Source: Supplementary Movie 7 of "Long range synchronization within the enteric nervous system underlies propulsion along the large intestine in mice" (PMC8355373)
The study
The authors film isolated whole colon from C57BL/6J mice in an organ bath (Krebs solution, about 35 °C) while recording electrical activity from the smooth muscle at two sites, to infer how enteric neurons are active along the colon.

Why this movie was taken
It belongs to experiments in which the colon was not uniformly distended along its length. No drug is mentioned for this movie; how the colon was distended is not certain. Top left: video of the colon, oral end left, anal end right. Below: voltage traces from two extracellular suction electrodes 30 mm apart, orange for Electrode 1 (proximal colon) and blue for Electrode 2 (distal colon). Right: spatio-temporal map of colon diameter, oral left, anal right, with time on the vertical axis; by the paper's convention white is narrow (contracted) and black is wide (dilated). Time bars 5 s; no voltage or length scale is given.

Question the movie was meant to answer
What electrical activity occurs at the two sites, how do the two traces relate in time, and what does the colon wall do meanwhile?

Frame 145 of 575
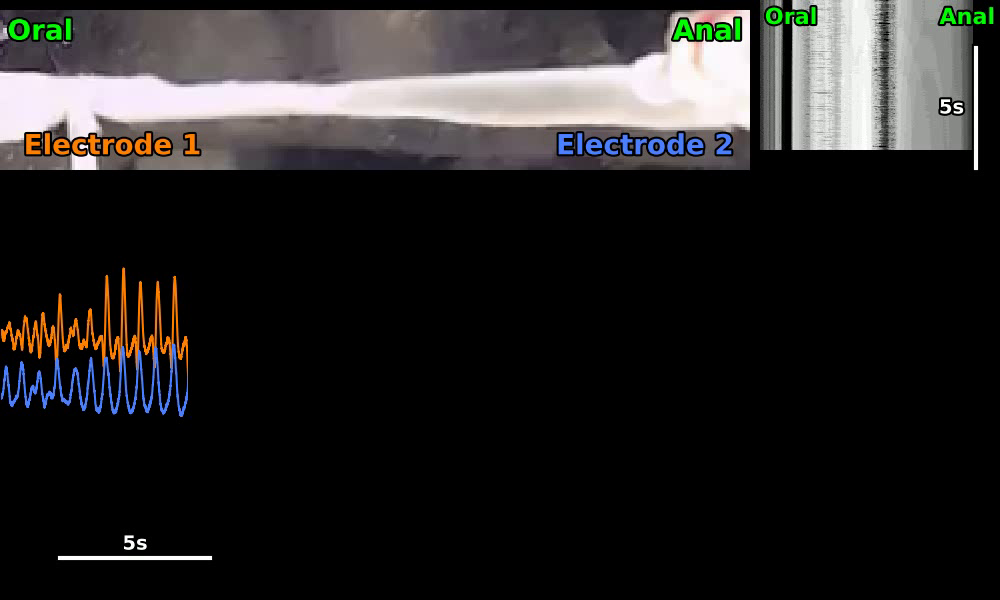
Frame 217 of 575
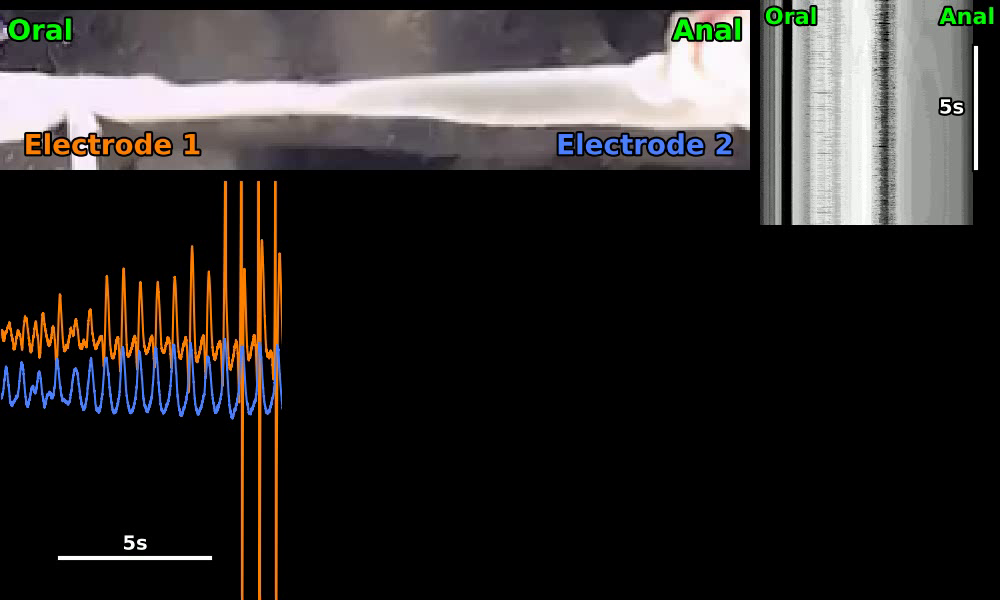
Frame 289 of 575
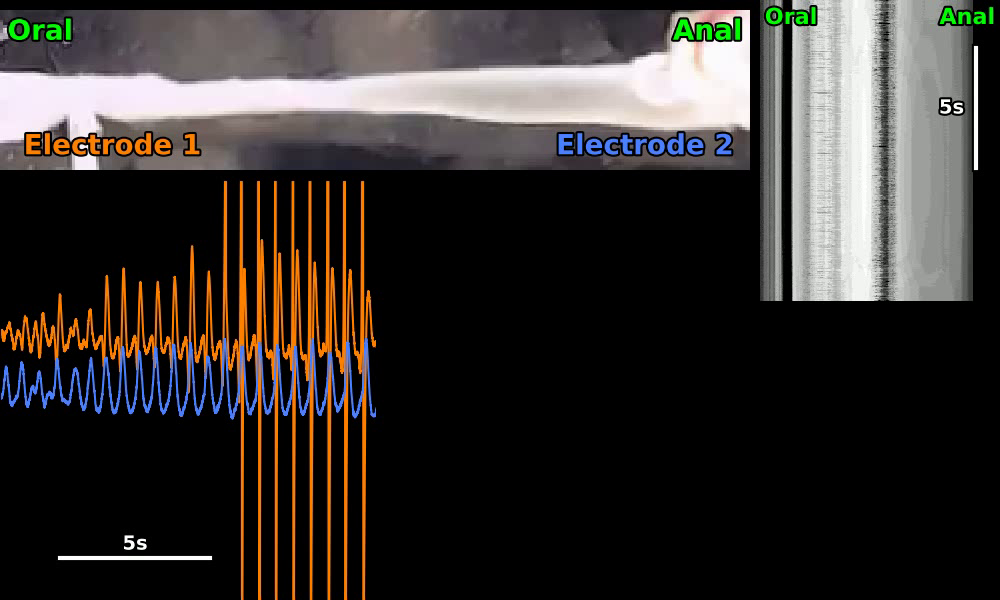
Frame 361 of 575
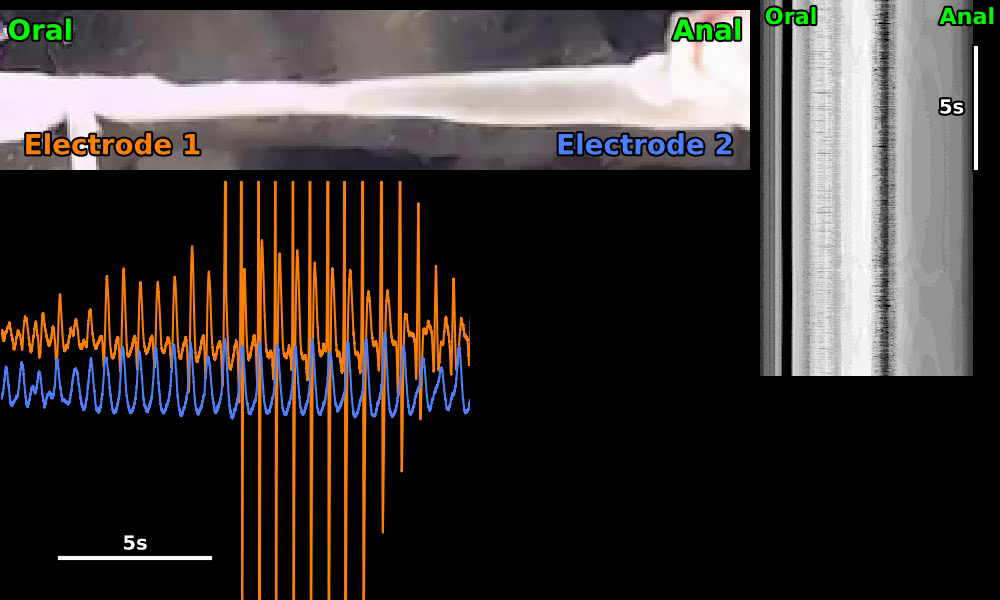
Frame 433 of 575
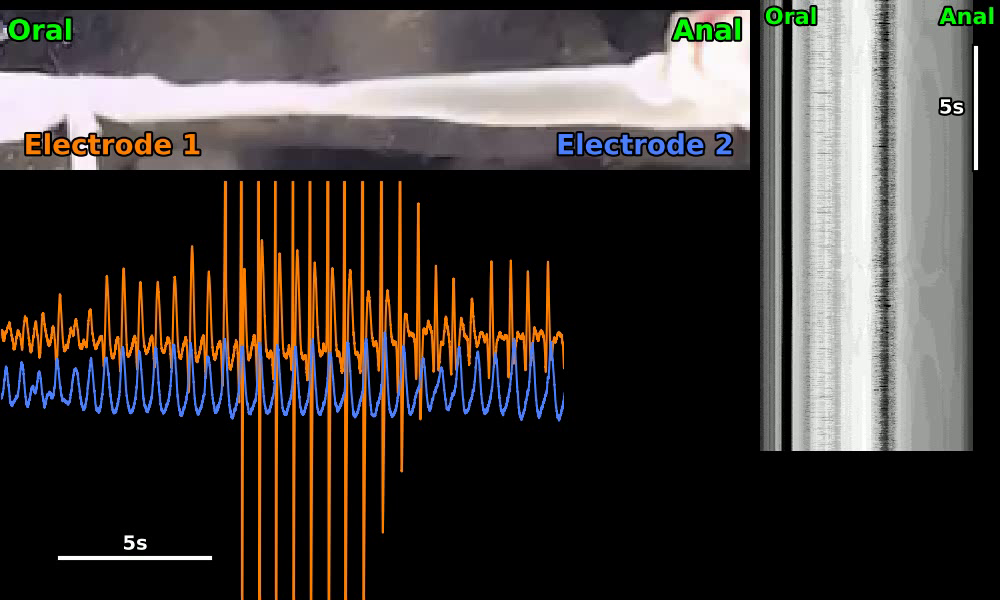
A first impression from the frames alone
The strongest muscle spiking arises in the narrow segment, not the stretched one. Seen: from about 7.3 to 13 s the proximal trace gives eleven off-scale deflections while the colon there stays narrow and opaque. The visibly widened distal part keeps a broad wave of steady height and never spikes. Established: wall stretch is a main stimulus for enteric reflexes and raises muscle excitability, so the stretched end might be expected to spike first. Inference: distension may set the shared rhythm through long enteric pathways, while spike threshold is set locally. The distended muscle could be held down by inhibitory input, or the narrow muscle could already be tonically depolarised. Unequal electrode gain or seal is a serious alternative, because no voltage scale is given.

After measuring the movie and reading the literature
Proximal colon spikes while distal colon stays subthreshold
Both ends of this mouse colon share a rhythm of nearly two beats per second but only the upper end fires full spikes; the source paper already reports this and attributes it to downward-running inhibition, and in two other recordings spikes also arise in stretched wall.

What is untested comes first: nobody reported a drug test or an electrode swap in this non-uniformly distended state, so the mechanism in Movie 7 is inferred.

What is seen is clear. The proximal electrode gives eleven off-scale biphasic deflections from 7.3 to 13.0 s, and a twelfth that just fits, at 1.76 Hz. The distal electrode answers with a smooth wave in each of those cycles, none with a spike, and lags by up to 100-160 ms. The distal wave is not quite steady, rising from about 38 to 65 px and falling again. Wall width does not change with the burst where it could be measured. Electrode 1 lies where the wall is less wide than the distal end, though not at its narrowest.

The first reader framed this as narrow muscle against stretched muscle. Other movies separate width from position. In Movie 3 all 7 large proximal spikes come while the adjacent wall is distended, 49-51 px against 34 px at rest. In Movie 5 all 15 large distal spikes of the late burst come while the distal wall is still wide. So narrowness is not needed, and stretch does not prevent spiking. This is one recording for each. Some measurements point the other way: in Movie 3 large proximal spikes cease as the wall narrows, and 8 of 14 distal ones come in narrowed wall. In Movie 5 the distal site also fires twice before the proximal burst and shows one sharp tall wave within it. Local state may therefore modulate spiking, and distal suppression is not absolute.

The reader's inhibitory sub-hypothesis is the authors' own. Supplementary Figures 4 and 5 plot this kind of burst from the same preparation with a common voltage bar. The Figure 5 legend says action potentials occur proximally "but they are suppressed in the distal colon", with the proximal region contracted and the distal one distended. Figure 9 shows that blocking nitric oxide synthesis raises distal but not proximal spiking and removes the delay, in four animals during fluid propulsion. The Discussion and Figure 10 extend that circuit to non-propagating contractions.

A poor distal seal remains the main technical rival. Distal electrodes spike off-scale in the two other recordings, yet this one shows no spike burst in either complex of Supplementary Figure 5b.

Verdict: real, already reported and explained by the source paper. The nearest other paper opened, PMC3796268, supplies the same ingredients without the two-site comparison in the passages read. What is left is a small corollary about wall width, from two recordings.

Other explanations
1. Narrow or stretched state of the wall sets spiking: about 5% as main cause. Against: 7 of 7 proximal spikes in widened wall (Movie 3) and 15 of 15 distal spikes in wide wall (Movie 5). For: in Movie 7 width and position are confounded; in Movie 3 proximal spikes cease as the wall narrows. One recording each.
2. Poor seal or gain at Electrode 2 in this preparation: about 10%. Against: distal sites spike off-scale in Movies 3 and 5, and the figures use a common voltage bar. For: this distal site fires no spike burst in either complex of Supp. Fig. 5b; AC and DC amplifiers favour spikes and slow potentials respectively, and which fed each trace is not stated. Test needed: electrode swap; cannot be run.
3. Movement artefact at Electrode 1: about 3%. Against: image shift sd about 0.1 px with no change during the burst, and the sharp biphasic form the authors call action potentials. A tiny local twitch cannot be excluded.
4. Proximal muscle is simply more excitable: about 7%, may contribute. Against: the distal site spikes strongly later in the complex and under L-NOARG.

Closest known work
PMC8355373 (source, opened): same finding and same explanation; nothing material is left as new in the reported observation. Left over: only a per-spike comparison with wall width from two of its own movies.
PMC3796268 (opened at selected passages): mouse colon complexes as cholinergic 2 Hz oscillations plus release from ongoing inhibition, with an NOS inhibitor raising complex frequency. Same ingredients; the passages read have no comparison of a contracted and a distended site.
PMC6416298 (abstract only): tonic nitrergic inhibition in mouse proximal colon; local, no two-site comparison.
PMC7418536 (abstract only): ~2 Hz myenteric firing in complexes; different question.

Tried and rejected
First script failed. The fixed 46 px diameter at x=120 in a check was suspect and rechecked on the mean image (43-46 px). Mid-colon registration jumped up to 5 px (sd 1.4) without a change in means; treated as registration instability, not motion. Narrow wall as the cause of spiking: tested per spike in Movies 3 and 5 and rejected as a requirement. Claim that width is wholly irrelevant: dropped, because Movie 3 proximal spikes cease on narrowing. Claim that distal muscle never spikes during a proximal burst: limited to Movie 7. Five searches found nothing closer than the source. Supplementary Movies 1 and 2 (1 mm separation) were not opened, as they have no proximal-distal comparison.

